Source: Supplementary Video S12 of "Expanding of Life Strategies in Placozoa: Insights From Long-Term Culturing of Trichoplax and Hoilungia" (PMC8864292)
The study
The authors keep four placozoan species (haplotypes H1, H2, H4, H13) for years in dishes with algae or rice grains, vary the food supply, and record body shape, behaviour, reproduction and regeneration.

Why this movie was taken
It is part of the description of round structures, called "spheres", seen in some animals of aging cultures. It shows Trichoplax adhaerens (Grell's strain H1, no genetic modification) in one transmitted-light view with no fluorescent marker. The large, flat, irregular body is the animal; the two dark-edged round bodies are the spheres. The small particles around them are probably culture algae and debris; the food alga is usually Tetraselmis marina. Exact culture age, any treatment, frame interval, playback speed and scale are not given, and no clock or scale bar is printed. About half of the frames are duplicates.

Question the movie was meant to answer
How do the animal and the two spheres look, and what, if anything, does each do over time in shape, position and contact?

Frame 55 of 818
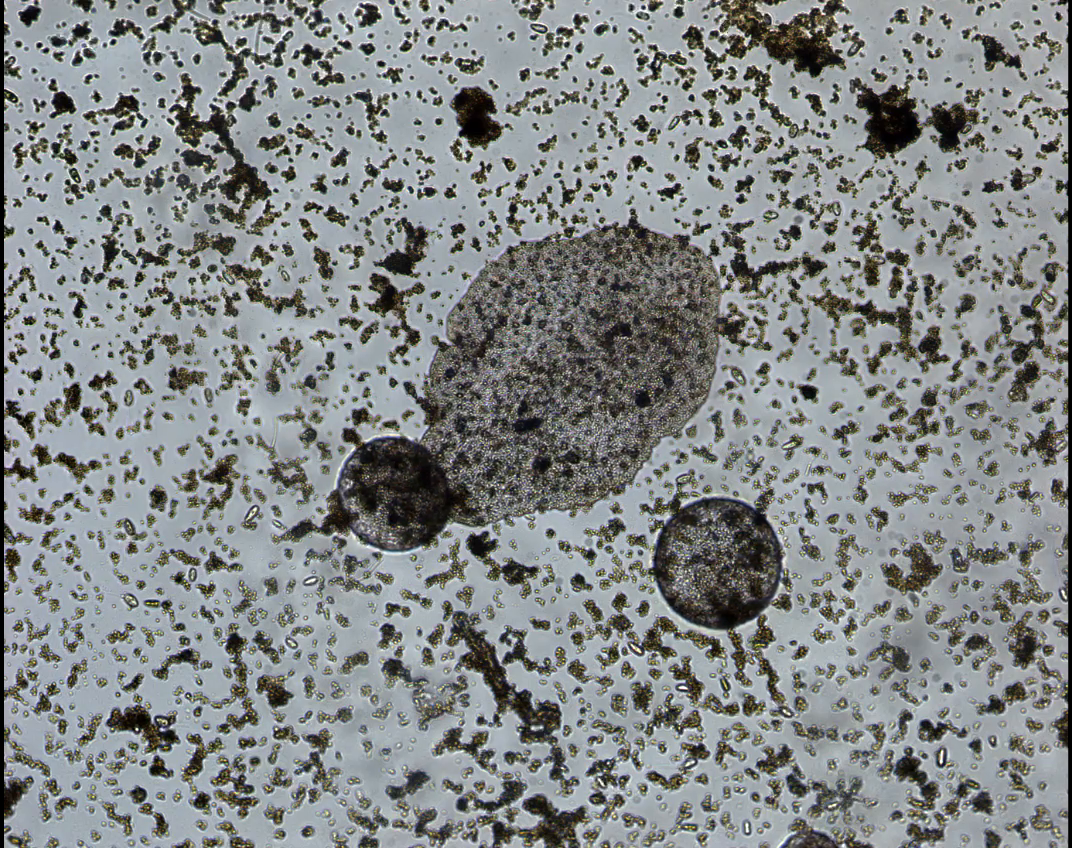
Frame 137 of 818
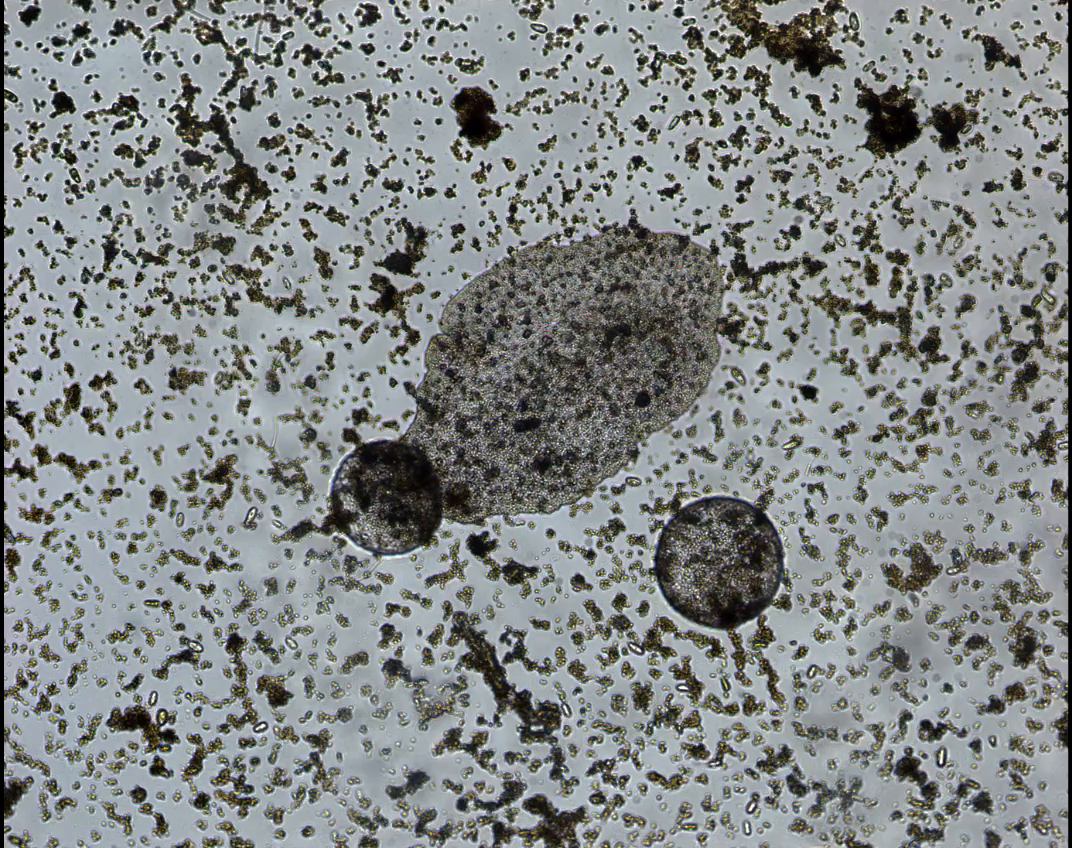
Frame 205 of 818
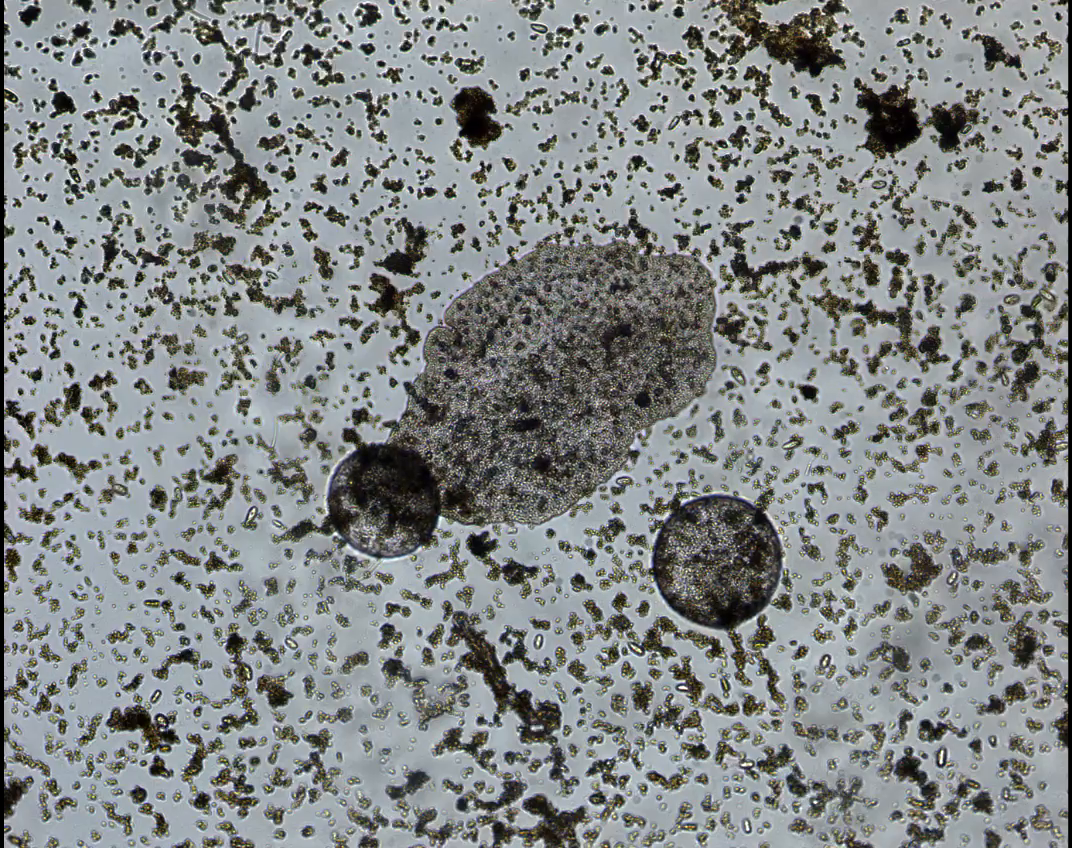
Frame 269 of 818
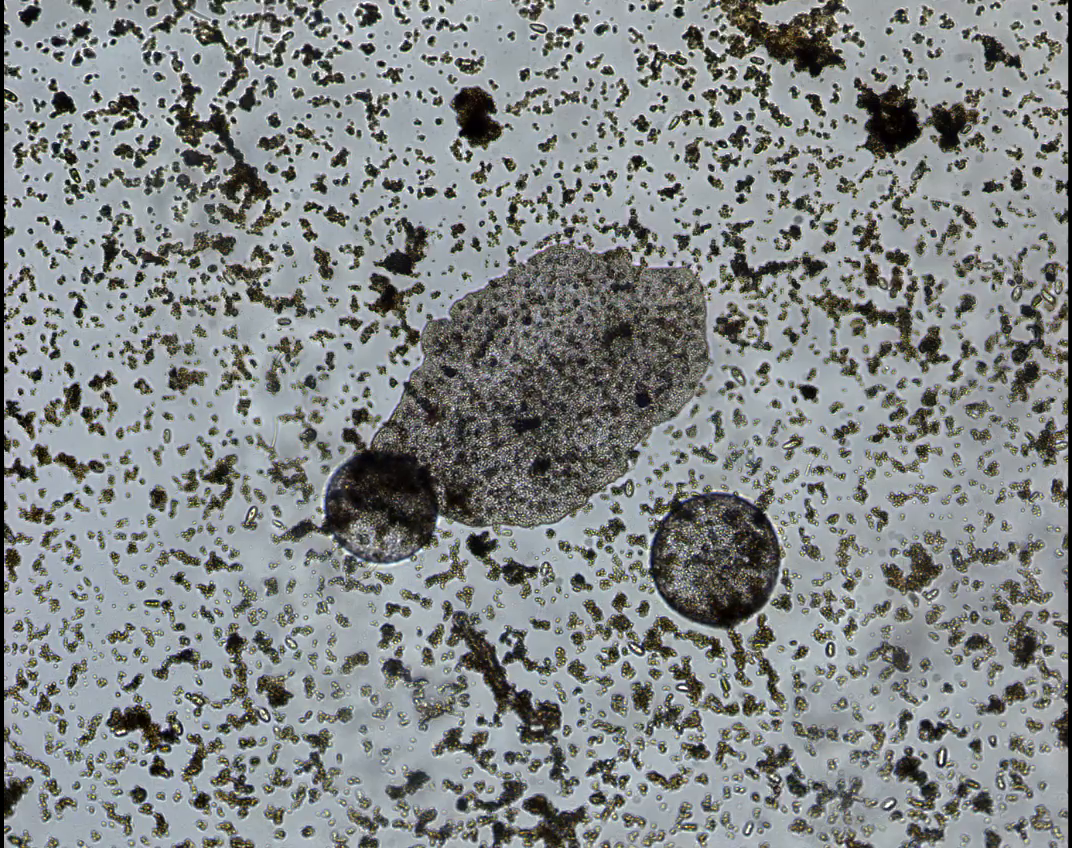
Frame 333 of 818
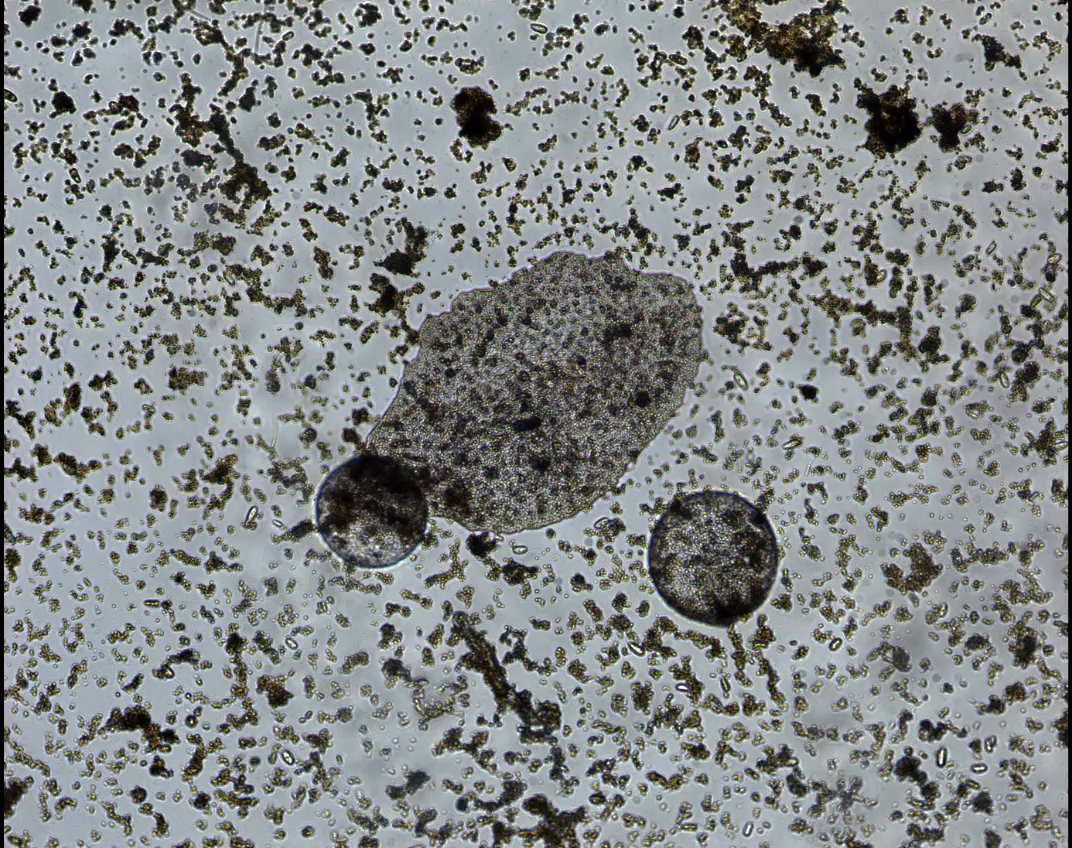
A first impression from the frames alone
The touching sphere appears to roll outward, then along the animal's edge. Seen, from the earlier notes: its fine grain moved roughly 1.7 times as far as its outline in a broadly similar direction, while most large dark patches stayed with substrate clumps. Inference: the upper wall moves faster than the centre, as in rolling. It may be driven by the animal's moving edge, by the sphere's own cilia, or through a flexible link. Movement along the edge in the same direction as neighbouring tissue (about 421 and 723) favours mechanical coupling. Rotation would limit how rigid an attachment could be.

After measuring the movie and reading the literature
Rolling of a Trichoplax sphere not demonstrated
In the one sphere that touches this Trichoplax, the fine texture drifts further than the sphere's outline, but it does not follow the outline's turns as the top of a rolling ball would, and what drives the extra drift is not known.

What is missing comes first. The movie has one focal plane and no surface marker, so no test here can say which layer the grain belongs to. Everything concerns one touching sphere, with one free sphere beside it.

The claim is that the touching sphere rolls because grain on its upper wall outruns its outline. The excess is there in net terms. With a steady stage and good circle fits, the outline moved 9 px up and 51 px left; its central grain moved 22 up and 64 left, or about 21 and 73 after subtracting the static substrate image. That is 1.3-1.5-fold, not 1.7-fold. The grain did not follow the outline's path: up to about frame 333 the outline went 17 px down while the grain went 8 px up.

Rolling predicts that at every turn the top wall moves at twice the speed of the centre. Simulated spheres on the real substrate, given the real outline path and the same tracker, gave slopes of 1.92 for rolling tops, 0.97-0.98 for translation and 0.14 for rolling bottoms. The movie gave 0.71-0.77 through zero and about 0.2 with a free intercept. Upper-wall rolling on the substrate is therefore not supported in this sphere.

What the grain is remains inferred. The spheres are hollow by the authors' account and partly transparent here: algal texture recorded before a sphere arrived is still recognisable once covered (r 0.47 and 0.38), although the reverse test was weak in the free sphere (0.14). In the free sphere the outline shifted about 21 px while grain hardly moved, as see-through substrate or a lower wall would give. The touching sphere is about half as bright as the free one, suggesting overlapping animal tissue, as in Supplementary Figure S7. Neighbouring tissue also drifted outward.

Several results go against overlap as the cause. Grain in the sphere's bright window gained as much on the outline as grain in the dark part, and dark-part grain matched the neighbouring tissue poorly (r 0.50 and 0.09). Removing the substrate raised the excess. Slow slipping rotation, perhaps driven by the animal, therefore stays a serious rival, at about one in three. The driver is untested, and no limit on attachment rigidity follows.

None of the five other movies opened could test this. The source paper, in the parts read, reports no sphere motion and describes hollow spheres as having no recognised behaviours. Figure S4 shows a similar animal during separation of spheres. Focus stacks of both walls with surface beads would settle it.

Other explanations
1. Slow turning or slipping of the sphere wall, not locked to its translation, perhaps driven by the animal's edge or cilia: about 35%. For: outward drift remains after substrate removal and in the bright window. Against: the wall cannot be identified; the velocity map gives no clean rotation field.
2. Rolling on the substrate with the upper wall in view (the first reader's idea): about 5%. For: net excess; bright-window grain covaries with the outline (r 0.86, 0.86). Against: bright-window slope 0.83, centre 0.7/0.2, not 1.9; opposite y motion.
3. Rolling seen at a lower wall in focus: for the free sphere, slope about 0 matches the simulated bottom wall, but see-through substrate predicts the same. For the touching sphere it would need slip and then falls under rival 1.
4. Focus change, compression or tracking bias: about 10%. Key-frame jumps recur about every 15 unique frames, yet lag-4 and lag-8 sums agree and simulated motion is recovered; simulated frames were not re-encoded. Slow focus change inside the sphere is untested. Stage drift is excluded.

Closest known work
PMC8864292 (opened, the source; the only paper opened): hollow spheres form from the upper layer and separate; same structures and same movie, no motion measured. Left as new: only the measurement that grain outruns the outline in one touching sphere, cause unknown. Abstract openings only, not opened: PMC4558020, PMC5612019, PMC6737977 (ventral-cilia gliding), PMC10089153 (locomotor order and size), PMC8639732 (fiber cells in wound healing); what I saw of these does not mention spheres. Thiemann and Ruthmann 1988-1991 and Grell 1971 are known only as cited in the source. Three searches found no report of rolling spheres, which is a thin search.

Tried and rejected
First circle fit of the free sphere locked onto the wrong place and was redone. Raw grain tracking is pulled toward zero by the substrate: simulated top rolling on the free sphere reads 1.36 instead of 1.86, so I subtracted the static image; this is imperfect for slow motion (free-sphere bottom-wall control 0.20-0.37). I first held that overlapping animal tissue explains the excess; splitting dark and bright parts did not bear this out, so I lowered it. The split is by brightness, so it does not guarantee that the bright window is free of overlap. Long-lag patch matching in the free sphere was low and scattered outside zero shift.

